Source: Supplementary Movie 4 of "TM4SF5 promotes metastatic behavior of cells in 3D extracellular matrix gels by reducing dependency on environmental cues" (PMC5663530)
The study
The authors embed human cancer cells with or without TM4SF5, a four-pass transmembrane glycoprotein highly expressed in liver cancer, in gels of Matrigel and/or collagen I, and film how they behave.

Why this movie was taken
It tests how cells behave beside neighbours of a different type. SNU449 hepatocellular carcinoma cells carrying a control vector (SNU449Cp, no TM4SF5; CellTracker Green CMFDA, green) and SNU449 cells expressing TM4SF5 (SNU449Tp; CellTracker Red CMTPX, red) were mixed 50:50 in 3D Matrigel. The dyes mark which population a cell belongs to, not any activity. Single panel, live widefield-type fluorescence at 37°C; no inhibitor is mentioned for this movie. The legend gives 30 min per frame for 5 h, which does not fit the 30 frames in the file, so the timing is uncertain. Scale bar 100 µm.

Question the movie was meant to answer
When the two populations share a gel, how does each behave over time, and how are they arranged relative to each other?

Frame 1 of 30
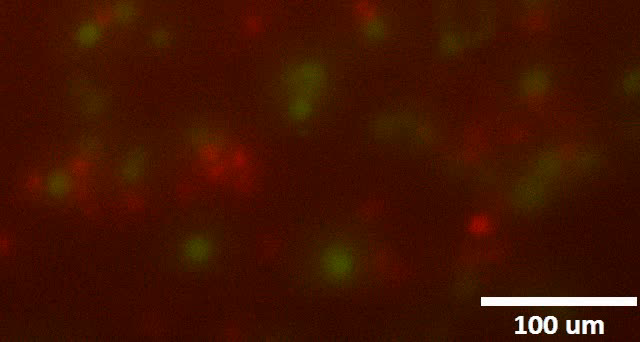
Two populations of the same liver cancer line share one Matrigel, a soft basement-membrane gel rich in laminin and collagen IV that cells grip mainly through integrins. They differ by design in TM4SF5, a membrane protein that in other work associates with integrins and growth-factor receptors and promotes FAK signalling, migration and invasion. In a 3D gel, each cell's behaviour depends on the balance between matrix grip, actomyosin contraction and cell-cell adhesion. Mixing the populations asks whether TM4SF5 shifts that balance cell by cell, and whether the cells intermingle, sort or ignore each other. The CellTracker dyes are trapped in the cytoplasm, so they report identity only.

At the start both populations are dispersed through the gel and largely rounded, with no clear protrusions, though blur from cells at other depths could hide thin ones. Many CMFDA-labelled control cells sit alone or in small groups as compact bodies roughly 20 µm across. CMTPX-labelled TM4SF5 cells also occur singly, but several lie together in a loose cluster, and others flank a control cell nearby. These groupings may simply reflect seeding or contacts made before filming; one frame cannot show active assembly, and apparent neighbours may lie at different depths.

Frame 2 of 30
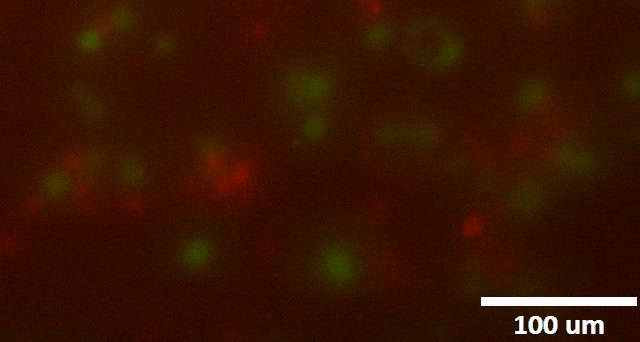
Most cells keep their neighbourhoods over this interval, so the mixture has neither sorted nor dispersed. Several cells shift a few micrometres in the same direction, by more in the upper field than the lower. That probably reflects the soft Matrigel settling or deforming and carrying cells with it, rather than migration.

One control cell stands out: the lower member of a central CMFDA-labelled pair shifts about 10 µm more than its partner, opening a gap. It stays round with no visible protrusion, so bleb-like amoeboid movement, loss of a weak contact or local gel flow are all possible. A lone TM4SF5 cell shifts about 5 µm sideways, also rounded.

The TM4SF5 cluster stays together, with its bright bodies less separate than before. This fits cells holding on to one another, but focus has changed, so tightening is not established. A pale control-labelled ring about 35 µm wide, only partly in view before, now lies fully in view and has crossed to the other side of a bright round control cell that drifts just 6 µm. A ring that passes over a neighbour so freely is probably the blurred outline of a control cell at another depth, although a hollow body is still possible.

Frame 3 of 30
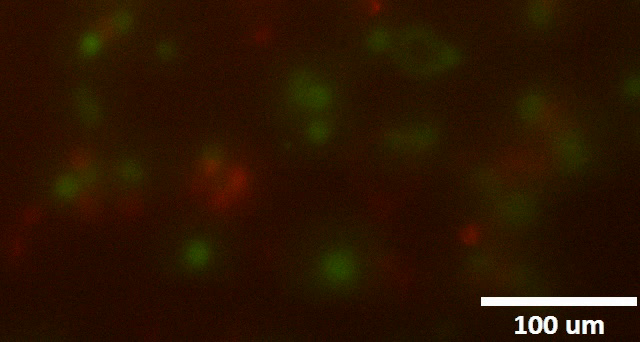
Cells of both types stay rounded and make only short local moves, so the mixture still has not sorted. Two control cells in the lower field barely move, while a control cell in the mixed group at far left shifts about 6 µm toward the TM4SF5 cluster and the lone TM4SF5 cell moves about 5 µm another way. These differences suggest some cell-by-cell motility on top of gel drift, though uneven gel deformation could also produce them.

The central control pair now moves together by about 4 µm and its gap no longer widens, which weakens the idea of ongoing separation. Its upper member resolves into two lobes, probably two overlapping cells coming into focus; division is not shown.

The pale control ring now reads as an oval wedged between two round control cells. The bright cell at one end drifts only about 4 µm with its neighbours while the ring edges away from it, so this cell is probably a separate one and not part of the ring. The TM4SF5 cluster remains cohesive and keeps its control-labelled neighbour.

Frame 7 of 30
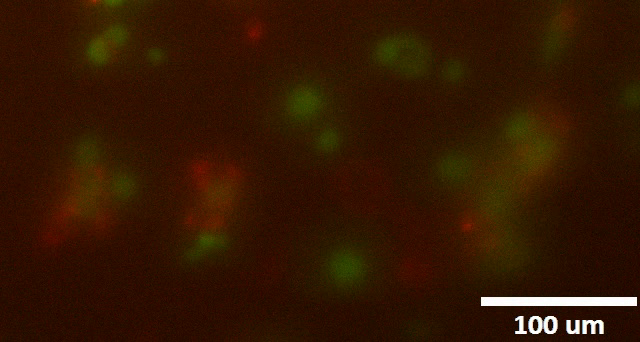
Cells of both types now converge into mixed clusters, so the mixture is aggregating without sorting by type. In the left group, a control cell descends about 25 µm while TM4SF5 cells approach from the opposite side by a similar distance. On the right, scattered control bodies and a band of TM4SF5 cells draw into one long mixed group, and a control cell nearby travels about 30 µm toward it, while the lone control cell in the lower field barely moves. Opposing paths argue against simple gel drift; active migration, or cells pulling on matrix and one another through actomyosin, are likelier.

The central TM4SF5 cluster extends toward the control cell below, which moves up to meet it, then becomes irregular and elongated at the contact, suggesting adhesion or traction. TM4SF5 bodies now flank a control-like signal at this cluster's centre, a possible outer position, though cells overlapping in depth could mimic it.

The pale control ring slides off the round control cell at one end and over the one at the other, while both cells simply drift with their surroundings. That favours a blurred control cell at another depth over a multicellular assembly.

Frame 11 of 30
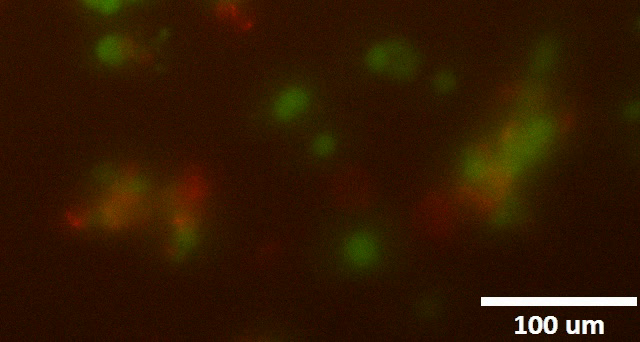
Mixed clusters now draw toward each other, so assembly has moved from cells joining groups to groups nearing groups. The left and central clusters close their centre-to-centre distance from about 80 to 45 µm, moving in opposite directions, which again argues against drift. Faint TM4SF5 signal spans the gap before it narrows most, so TM4SF5 cells may bridge it and pull; contraction transmitted through the Matrigel could do the same. The TM4SF5 cell on the left cluster's far side shortens from a tail into a compact body as it follows, resembling rear retraction.

A file of control and TM4SF5 cells from above the right group links up with it, and the control cell at the file's far end is then reeled in by about 20 µm. Joining end to end and then shortening suggests cells adhering and pulling on one another. The group also absorbs its control neighbour, while a blurred TM4SF5 cell travels about 35 µm to its edge. TM4SF5 signal lies mostly around its control-rich core, but the central cluster now has TM4SF5 cells above and control cells below, weakening the earlier idea of a flanked core there.

The control-only pair and pale ring mostly hold position, suggesting that control cells away from TM4SF5 neighbours move less, though the lone lower control cell shifts about 15 µm.

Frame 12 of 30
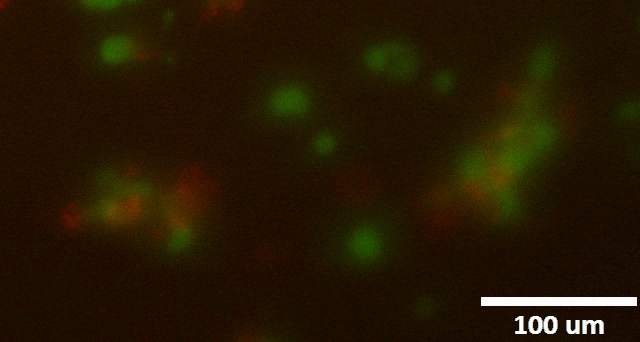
Aggregation slows to small rearrangements within the mixed groups: the left and central clusters stay about 40 µm apart, so their approach has paused without fusion. The control cell at the base of the central cluster edges roughly 4 µm toward the left one, within the range of gel drift. The TM4SF5 cell on the left cluster's far side rounds up but does not follow inward, which weakens the earlier reading of rear retraction during directed travel; loss of matrix grip or a change in focus could also round it.

The left cluster now resolves into separate bodies, with TM4SF5 cells low in the group and control cells above and beside them. Here TM4SF5 cells are interspersed, not peripheral, so an outer position is not general, although focus limits the reading.

At the right group, the control cell at the end of the mixed file is drawn in by another 9 µm or so, so assembly has not stopped everywhere. The TM4SF5 cell at the group's edge remains attached or closely apposed, probably held by cell-cell adhesion. The isolated control cells shift only about 5 µm or less and stay rounded.

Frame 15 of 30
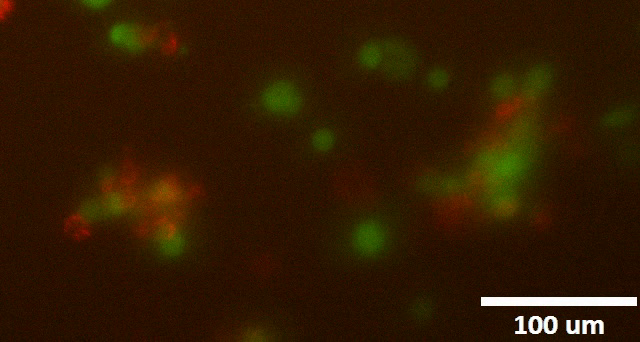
Assembly resumes: the left and central clusters close their gap and become one continuous mixed aggregate. The central cluster's TM4SF5 cells lead, shifting about 15 µm toward the left cluster, while the control cell at its base follows by about 6 µm. Adhesion followed by actomyosin pulling probably draws them together. TM4SF5 bodies now surround a control-like core in the central part, reviving the outer-position idea there, although other TM4SF5 cells remain interspersed and the two labels are still about equally common along the merged aggregate's rim.

The clearest traveller is a TM4SF5 cell at upper left, which moves about 40 µm in steady steps to a small group containing a control cell. That control cell elongates toward the TM4SF5 side, consistent with traction or adhesion, though a second overlapping cell could look similar.

In the right group, the uppermost control cell, at the end of the mixed file, draws about 15 µm toward the core, with TM4SF5 cells along several edges; stronger TM4SF5 signal partly reflects raised exposure and focus. Isolated control cells stay round and shift 6 µm or less, so large moves remain concentrated near mixed groups.

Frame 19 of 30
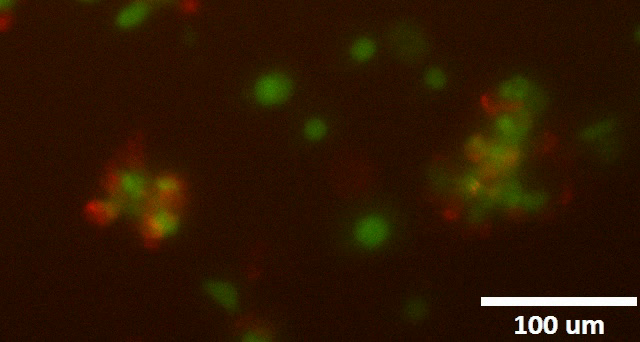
The left aggregate now compacts: its long axis shortens from roughly 90 to 65 µm as members are drawn inward. The outlying TM4SF5 cell makes most of its 17 µm move early, while the control cell at the base rises about 14 µm. Inward movement from separate sides fits actomyosin tension carried through cell-cell contacts, though traction on the Matrigel could contribute. Sorting begins here: the share of TM4SF5 signal lying in the outer 8 µm rises from about 44 to 59% while that of control signal stays near 45%, with TM4SF5 cells along much of the rim and below the former base cell, despite depth overlap. A faint TM4SF5 taper at the top may be a matrix-gripping protrusion.

The right aggregate draws its two uppermost control cells together and shortens from about 125 to 105 µm, but remains irregular, with TM4SF5 cells along several edges and less sign of sorting.

Isolated round control cells shift only 4–9 µm in similar directions, consistent with drift; one of them comes clear of the pale control disc that had overlapped it, so the two were not attached. An elongated control cell approaches the right aggregate by about 16 µm, and another tapered one appears beside the lower mixed group, so control cells are not inherently immobile.

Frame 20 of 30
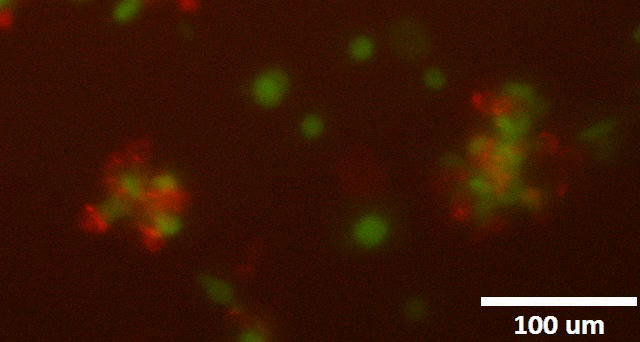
Compaction of the left aggregate pauses while its cells rearrange: the overall span stays near 65–70 µm, and the outlying TM4SF5 cell sits about 5 µm farther out, with a control body now distinct between it and the core. TM4SF5 cells occupy much of the outer edge, but one also lies between two control bodies, so the mixture is only partly segregated. Contacts are probably being remodelled under tension, although higher red-channel signal and changed focus also sharpen these boundaries. The upper TM4SF5 taper now looks broad and blunt, weakening its earlier reading as a matrix-gripping protrusion; it may be one or more cell bodies.

The right aggregate keeps its control-rich core, with TM4SF5 cells clearer at several edges and one lower-edge cell about 7 µm farther inward. Isolated control cells remain round and shift about 2 µm together, consistent with drift. The tapered control cell near the lower group shows a thin process pointing away from it, so that cell may be gripping matrix rather than joining the group.

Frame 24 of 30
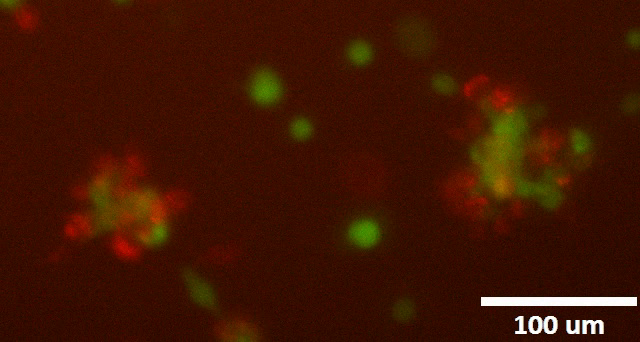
The mixed aggregates continue to sort, with control cells gathering into a continuous core while TM4SF5 cells remain as lobes around it. In the left aggregate, separate control bodies draw together, yet the overall span widens slightly to about 80 µm because TM4SF5 cells stand farther out on several sides. This is rearrangement rather than further compaction. Stronger adhesion or tension among control cells, with TM4SF5 cells gripping the matrix, could produce it; defocus may exaggerate the core's continuity. One control cell still reaches the lower edge.

In the right aggregate, the uppermost control cells withdraw about 10–15 µm into the core, leaving two TM4SF5 bodies exposed at the top. The elongated control cell nearby approaches by roughly 10–15 µm and rounds up beside outer TM4SF5 cells, suggesting recruitment, while a control-rich arm extends along the lower side.

Isolated round control cells shift only about 3–6 µm, mostly together. The tapered control cell loses its lower taper but keeps the one facing the left aggregate, so its direction of travel remains open.

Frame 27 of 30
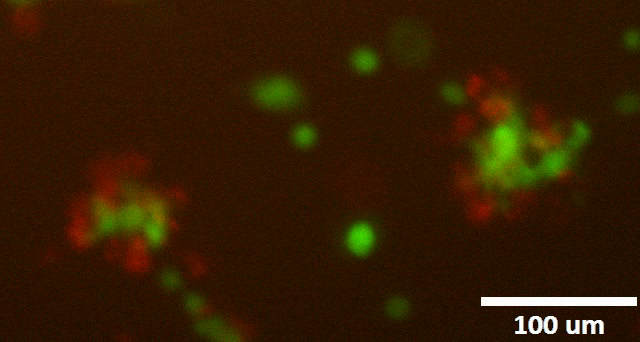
Control cells in the right aggregate now link into one continuous mass: the lower arm swings upward by about 20 µm, and its end meets the control cell recruited earlier on the far side, curving around an unlabelled gap about 13 µm wide and the TM4SF5 cells beside it. Control-control adhesion that holds once cells touch, plus shared actomyosin tension, probably drives this. The recruited cell moves about 8 µm against the drift of isolated cells and stretches toward the arm, so it takes part in the closure. TM4SF5 cells persist as separate bodies on most outer edges, though brighter CMFDA signal exaggerates the core.

In the left aggregate, control bodies join into a band with TM4SF5 cells above, beside and below, while the overall span changes little. Sorting sharpens here, with about 30% of control signal now in the outer rim against about 50% of TM4SF5 signal.

Below it, the tapered control cell resolves into two rounded bodies, so it was probably two aligned cells, or it divided. They form a chain between the aggregate and the lower mixed group, which advances about 14 µm; a faint TM4SF5 cell also approaches by nearly 20 µm. Isolated control cells mainly drift, but the upper one broadens, perhaps as overlapping cells separate.

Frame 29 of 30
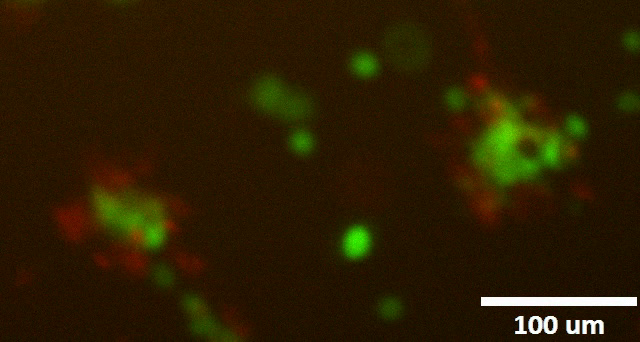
TM4SF5 cells now spread outward from the mixed aggregates while the control cells consolidate inside, so sorting continues without tighter overall packing. At the right aggregate, a faint TM4SF5 process or file of cells reaches about 45 µm from the top into the gel, starting as a spot beyond the topmost TM4SF5 cell. Another TM4SF5 body stands farther out on the lower side. At the left aggregate, the outermost TM4SF5 cell shifts about 8 µm outward, and a small separate one moves steadily away by about 20 µm. Stronger integrin grip and protrusion into Matrigel probably drive this, though focus changes could reveal material already there.

Control cells close more completely around the unlabelled gap at right, and those at left condense into an oblique mass, fitting cohesive contacts under tension. One control cell rounds and detaches from the arm's tip, so not every contact holds.

The upper control body resolves into two lobes, supporting overlapping cells; isolated ones mainly drift.

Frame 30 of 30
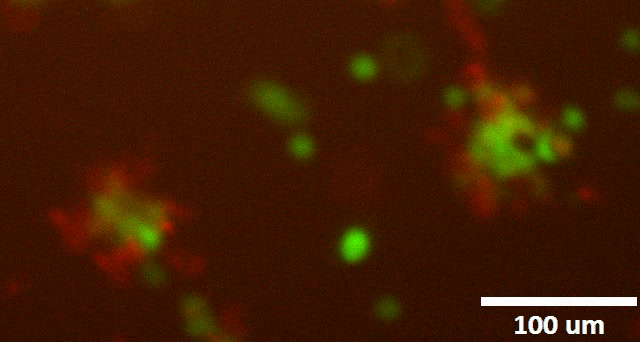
The mixed aggregates end the movie partly sorted, with control cells cohesive inside and TM4SF5 cells extending into the gel. The TM4SF5 strand above the right aggregate is now thicker and nearly continuous for about 55 µm, up to the edge of the view. It brightens while the TM4SF5 cell at its base does not, so higher red signal alone does not explain it. That supports real outgrowth, but its far end is out of sight, so a file of cells arriving from outside or coming into focus is also possible. The small TM4SF5 cell left of the left aggregate moves another 9 µm away, and the outermost cell there becomes pointed outward. Integrin grip and protrusion probably outweigh cohesion in these cells.

The control ring still encloses its gap, about 13 µm wide, while the detached control cell stays round and separate. Mixed signal over the left core and beside the ring shows that the populations overlap, at least in projection, so segregation is incomplete.

Isolated control cells remain round and move only 1–3 µm. The upper control body takes one elongated shape again. It has shown two lobes on several occasions since the start, so it is probably a pair of control cells that stay attached while turning about each other.

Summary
SNU449 cells in Matrigel balance integrin grip, actomyosin pull and cell-cell adhesion; TM4SF5 probably shifts that balance. Times are given as frames because the legend's interval does not fit the file.

At frame 1 both populations are dispersed and mostly rounded. By frame 7 TM4SF5 and control cells converge from opposing directions into mixed clusters, which argues against gel drift alone. At right, a mixed file of cells links up at frame 8 and is reeled in until about 15. The left and central clusters narrow their gap by frame 11, pause at 12 and merge by 15, with TM4SF5 cells leading. The left aggregate compacts by frame 19.

The aggregates then rearrange. By frame 24 control cells form largely continuous cores with TM4SF5 cells as lobes around them, and by frame 27 control cells link around an unlabelled gap at right. In frames 29–30 TM4SF5 cells extend outward, including a strand about 55 µm long. Control cohesion inside and TM4SF5 matrix grip outside would explain this, but neither was measured. Isolated control cells mostly stay round and drift.

The study's companion films fit this. Control cells filmed alone in Matrigel for about 20 h stay rounded and gather only into small compact groups of immediate neighbours. TM4SF5 cells alone pull into aggregates several times larger within about 5 h, and later bristle with long protrusions.

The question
The movie answers this partly. The populations first aggregate together (frames 7–15), then partly sort, with control cells mainly inside and TM4SF5 cells mainly outside. In the left aggregate both labels are equally common in the outer 8 µm at frame 15 (about 45% of each); by frame 30 it holds about 20% of control signal and 47% of TM4SF5 signal. The right aggregate sorts later and less (about 38 against 53%). TM4SF5 cells are often the movers and later protrude into the gel (15, 29–30). Control cells join aggregates and cohere there, while isolated ones stay round, although some control cells near aggregates also travel.

Sorting is incomplete: signals overlap in the cores, and some control cells reach or leave the edge. Only two main aggregates are in view, depth is unresolved and no dye-swap is shown. The single-population films make TM4SF5 a likely reason for the pulling and protrusion, but they do not show what sorts the cells. In Xenopus tissues, tension at contacts between unlike cells mattered more for separation than differences in adhesion or contractility [PMC5537356], so that too is possible.

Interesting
1. Control cells move and cohere mostly near TM4SF5 cells, while those farther away mainly drift (frames 7–30). Since control cells alone barely gather, TM4SF5 cells may recruit them by pulling on them or the matrix, or by secreted signals; local cell density could also explain it. Confidence: moderate for the pattern, low to moderate for the cause. Test: track cells in 3D against gel-embedded beads, vary the mixing ratio, add conditioned medium or inhibit myosin II.

2. A TM4SF5 strand extends from the right aggregate (29–30), perhaps one long protrusion or a file of cells invading collectively. Confidence: moderate that it is real outgrowth, since TM4SF5 cells alone form similar protrusions, but it runs out of view and focus changed; low on its structure. Test: confocal stacks with membrane and nuclear labels, with FAK or integrin blocking.

3. Control cells enclose an unlabelled gap about 13 µm wide (26–30), possibly an early lumen, trapped matrix, or an undyed or dead cell. Control cells filmed alone also end in rosettes with a dark centre, so closing around a space may be their own habit. Confidence: fairly high for the gap in projection, low for its identity. Test: stain apical markers, laminin and dead cells in 3D, and film longer.

